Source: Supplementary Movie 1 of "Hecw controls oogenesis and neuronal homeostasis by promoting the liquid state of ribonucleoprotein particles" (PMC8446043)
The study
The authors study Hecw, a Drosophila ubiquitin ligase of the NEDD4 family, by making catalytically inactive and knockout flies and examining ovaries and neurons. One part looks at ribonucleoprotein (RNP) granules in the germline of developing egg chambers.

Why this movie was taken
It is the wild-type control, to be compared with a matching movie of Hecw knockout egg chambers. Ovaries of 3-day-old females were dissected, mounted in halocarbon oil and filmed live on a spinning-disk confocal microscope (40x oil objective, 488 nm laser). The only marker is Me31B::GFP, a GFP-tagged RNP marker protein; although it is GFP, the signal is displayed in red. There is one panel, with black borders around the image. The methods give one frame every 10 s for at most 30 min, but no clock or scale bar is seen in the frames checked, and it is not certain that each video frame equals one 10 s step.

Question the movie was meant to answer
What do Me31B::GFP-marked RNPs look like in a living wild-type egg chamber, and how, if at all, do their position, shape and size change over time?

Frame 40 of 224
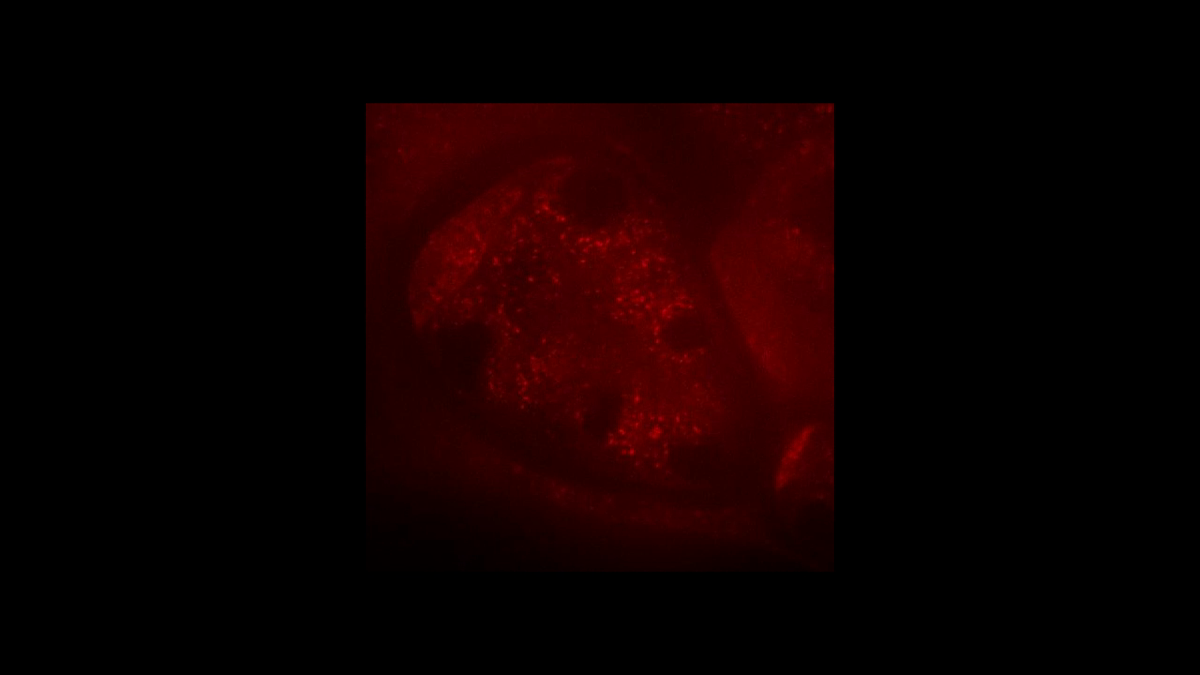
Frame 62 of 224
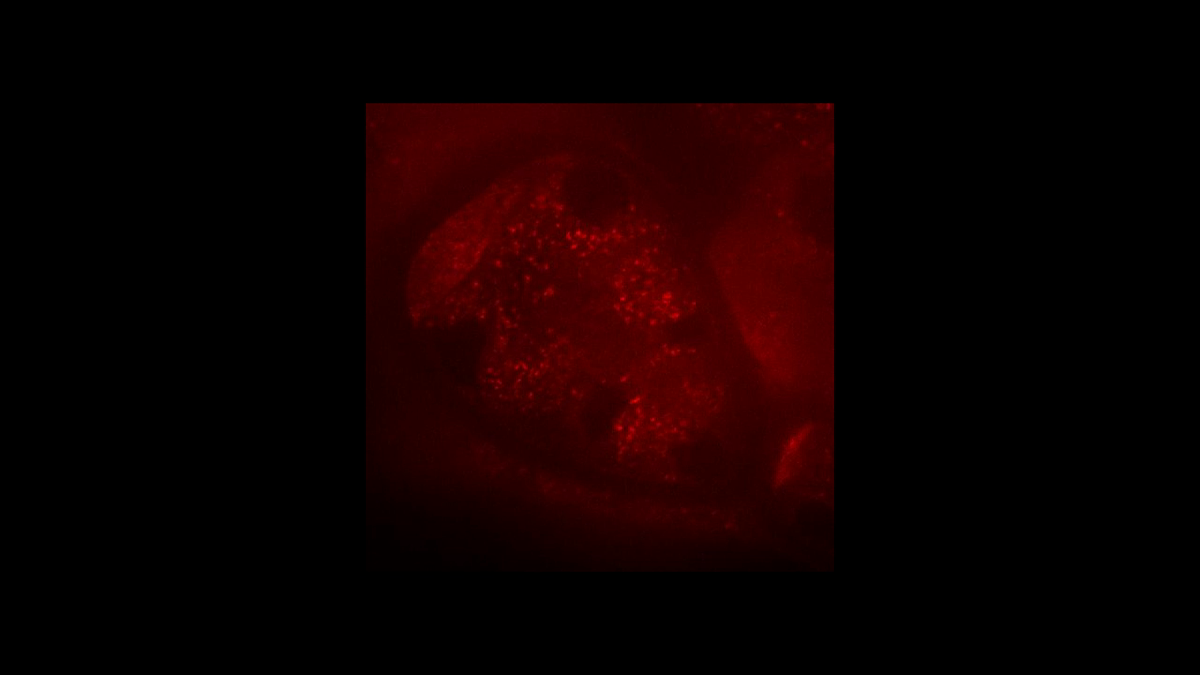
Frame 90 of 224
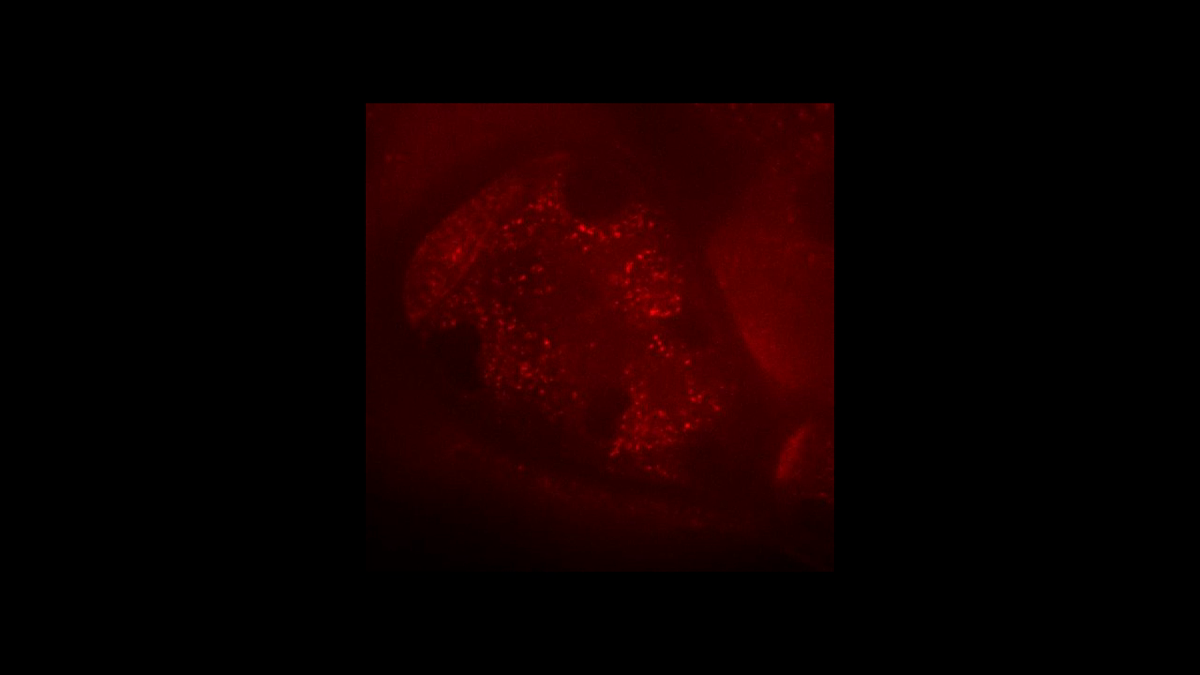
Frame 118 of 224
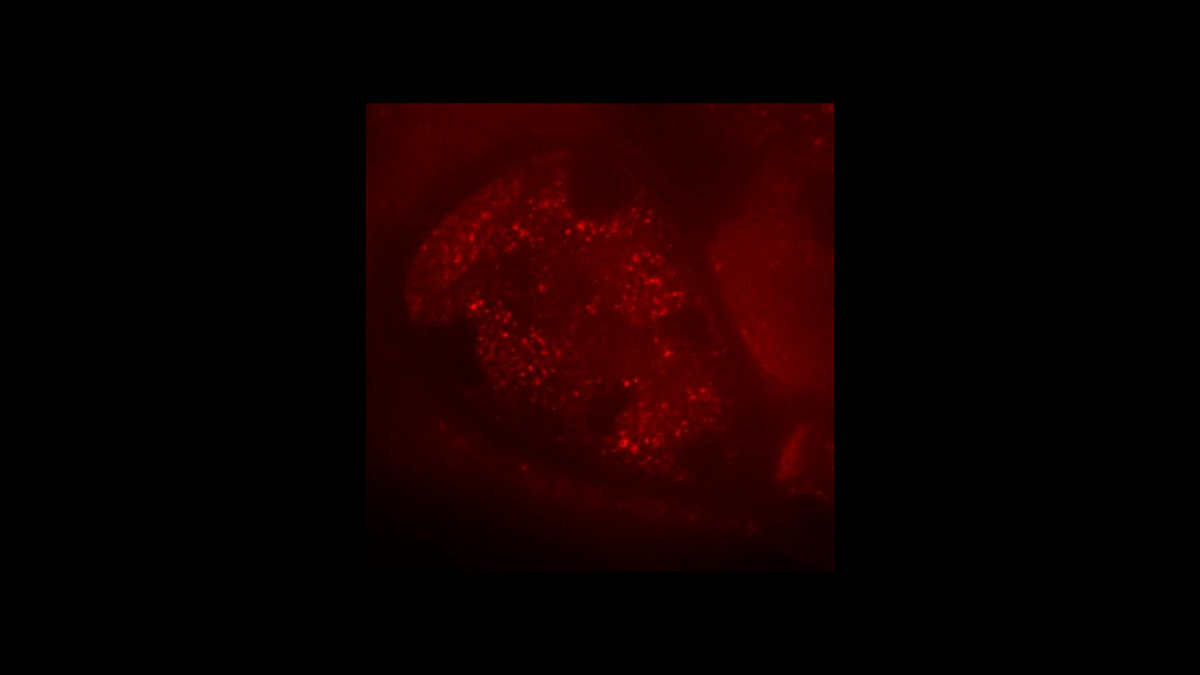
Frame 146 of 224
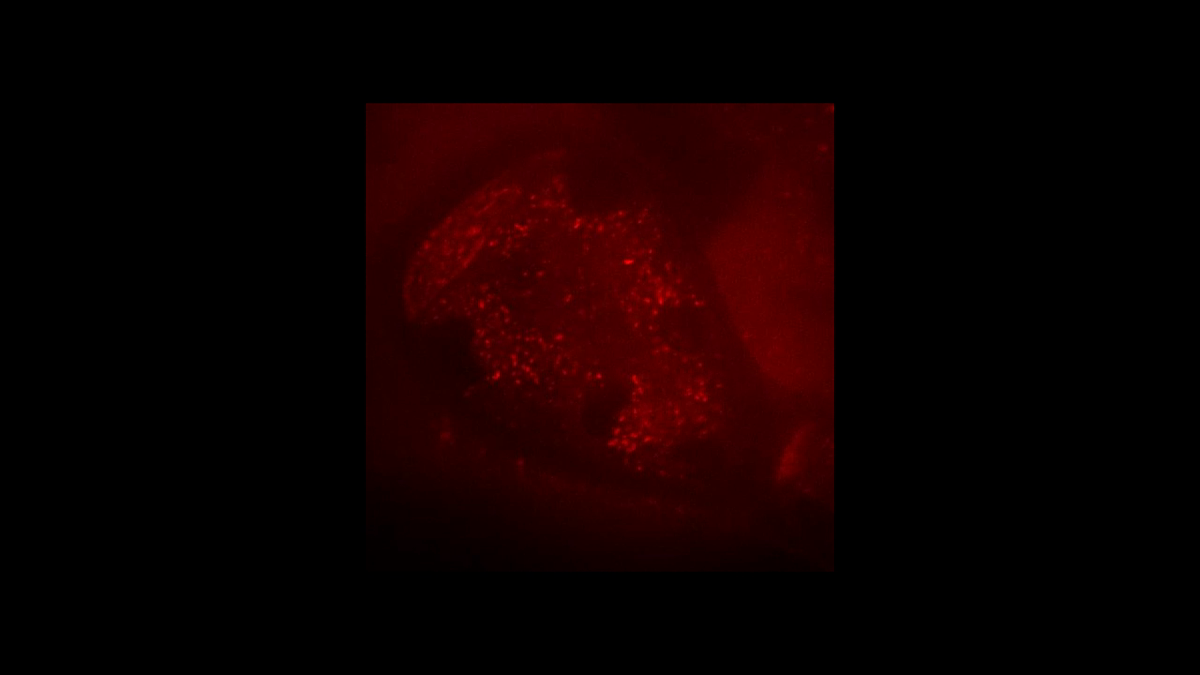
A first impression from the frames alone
Me31B bodies elongate in three separate regions during the same short episode, with different orientations. Seen: within about twenty frames the oocyte gathers a rod along its long axis. The patch beside the oocyte-side nucleus fills with short parallel streaks, clearest around frame 109. The field above the small nucleus holds several short rods lying in another direction. Because orientation differs by region, whole-sample motion during an exposure is a poor explanation. Inference: a chamber-wide mechanical or cytoskeletal event (a contraction pulse, a bout of streaming, or transient microtubule ordering) could align RNPs locally throughout the cyst. My notes treated the oocyte rod and nurse-cell streaks as unrelated. Their coincidence may be chance, because rods also occur singly at other times.

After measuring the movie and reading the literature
RNA-granule rods appear, but concert is unproven
In one living fly egg chamber some RNA-protein granules look like short rods around frames 100-118, but rods occur throughout the movie, most are beaded as if made of touching granules, and their coincidence in three regions is not reliably more than chance.

Cause cannot be tested here: there is one chamber, one optical plane, and no cytoskeletal marker. What can be tested is whether the rods are unusual and whether they coincide.

The shapes are real. All three named regions show elongated Me31B bodies. In the oocyte one lengthens to an aspect ratio of about 4 by frames 112-113, turns toward the oocyte long axis and gives way to beads from frame 114. The nurse-cell patch has near-parallel streaks for about eight frames around 109, and the upper field has a near-horizontal rod, mainly at 110-125.

They are not special to the episode. Rods occur in 180 to 198 of 224 frames in each of four regions, and rod number in frames 96-118 is unremarkable, though on the high side in two regions. In the window 173 of 204 rod detections are beaded, against 83% outside it and 0-2% of round bodies. That fits neighbouring granules touching or chaining; it is an inference from a single plane, and longer objects have more chance of a noise dip.

The evidence on synchrony is mixed. Elongation itself is uncorrelated between regions, but this measure misses weak elongation. The more sensitive measure, local alignment, detects an artificial 4-px blur and does show a shared peak at frame 108, p = 0.02-0.045. It needs exactly these three regions: no pair falls below 0.10, a fourth region weakens it to 0.08-0.21, and region-free tiles show nothing significant at that time. Masking the brightest object abolishes it in the oocyte but not in the nurse-cell patch or field, so these two did peak at nearly the same time; as a pair this is p = 0.15.

Oocyte contents move faster than usual at 103-113, still at the 96th percentile with the rod masked. A local flow there is plausible, and dynein-driven advection is published at stages 8-9 (PMC8896832). It was not chamber-wide: the nurse-cell regions keep their usual speed and whole-sample steps are about 0.12 px throughout. Axes in the three regions differ by only about 40 degrees, and Movies 1-3 share a weak 19-25 degree bias that may be optical.

Neither of two other movies tested shows synchrony. The source paper reports fusion and a constant pooled shape factor. The nearest result, extended Me31B bodies relaxing in mature oocytes (PMC8555633), covers the shapes; only an unproven coincidence is left.

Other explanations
1. Chamber-wide contraction, streaming or microtubule ordering. For: coherence peak at 108; fast oocyte. Against: nc, field and right region keep usual speed at 103-113 (0.60, 0.59, 0.62 against medians 0.62, 0.67, 0.58); speed over 17 tiles in 96-118 is at percentile 32, although the same test finds a shared speed peak near frame 6 (p = 0.0035, cause not examined); the fourth region is not raised in AR or rod count. About 5%.
2. Local flow or ordering in the oocyte, perhaps with the nearest nurse-cell edge. For: oocyte speed at percentile 96-100 even with the rod clipped or masked; rod moves roughly along its axis; left nc edge 1.22 px/frame against 95th percentile 1.16. Against: oocyte+nc coherence p = 0.21 and 1.0 masked. About 15%, and it can coexist with the best explanation.
3. Sample movement or exposure blur. Against: largest step 0.5 px, mean 0.125 px inside and 0.122 outside the window; rods last many frames. Under 3%.
4. Optical or camera bias. For: elongated compact objects share a weak 25, 21 and 19 deg bias in Movies 1-3 (axial order 0.17, 0.13, 0.12; 78 deg in Movie 4). Could favour apparent parallel streaks, not their timing. Contributor, about 25%.
5. Video compression shaping faint streaks: not excluded; frames look blocky.

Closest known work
PMC8555633 (opened at passages), nearest: Me31B::GFP bodies in mature oocytes are irregular, start extended and relax toward spheres, and undergo fusion and fission when extruded. Same marker and elongated shape; differs in stage and has no cross-cell timing. What is left as new here: only the unproven coincidence across cells.
PMC8446043 (opened, source): fusion and pooled shape factor; no regional alignment.
PMC8896832 (opened at passages): dynein-driven microtubule gliding and cytoplasmic advection in nurse cells and into the oocyte at stages 8-9; a possible cause of local motion, no granule elongation in the passages read.
PMC11065648 (Me31B review): search only, not opened.

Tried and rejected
- Three-region coherence peak (p = 0.02-0.045): not accepted as a chamber-wide event because it needs all three chosen regions (no pair below p = 0.10), and fails with the oocyte's bright rod masked, with normalised gradients, and in region-free tiles.
- My earlier reading that single bright objects explain the peak: true only for the oocyte; corrected by a check.
- My earlier suspicion that the oocyte speed was just the rod: not upheld; it stays at percentile 96 when masked.
- Drift: rejected. Chamber-wide speed-up: not found.
- A check's rod follower jumps between objects (field 96-100, 106, 108-109; oocyte 114 on), so only continuous runs were used. A check Rayleigh p-values may be too small because granules recur.

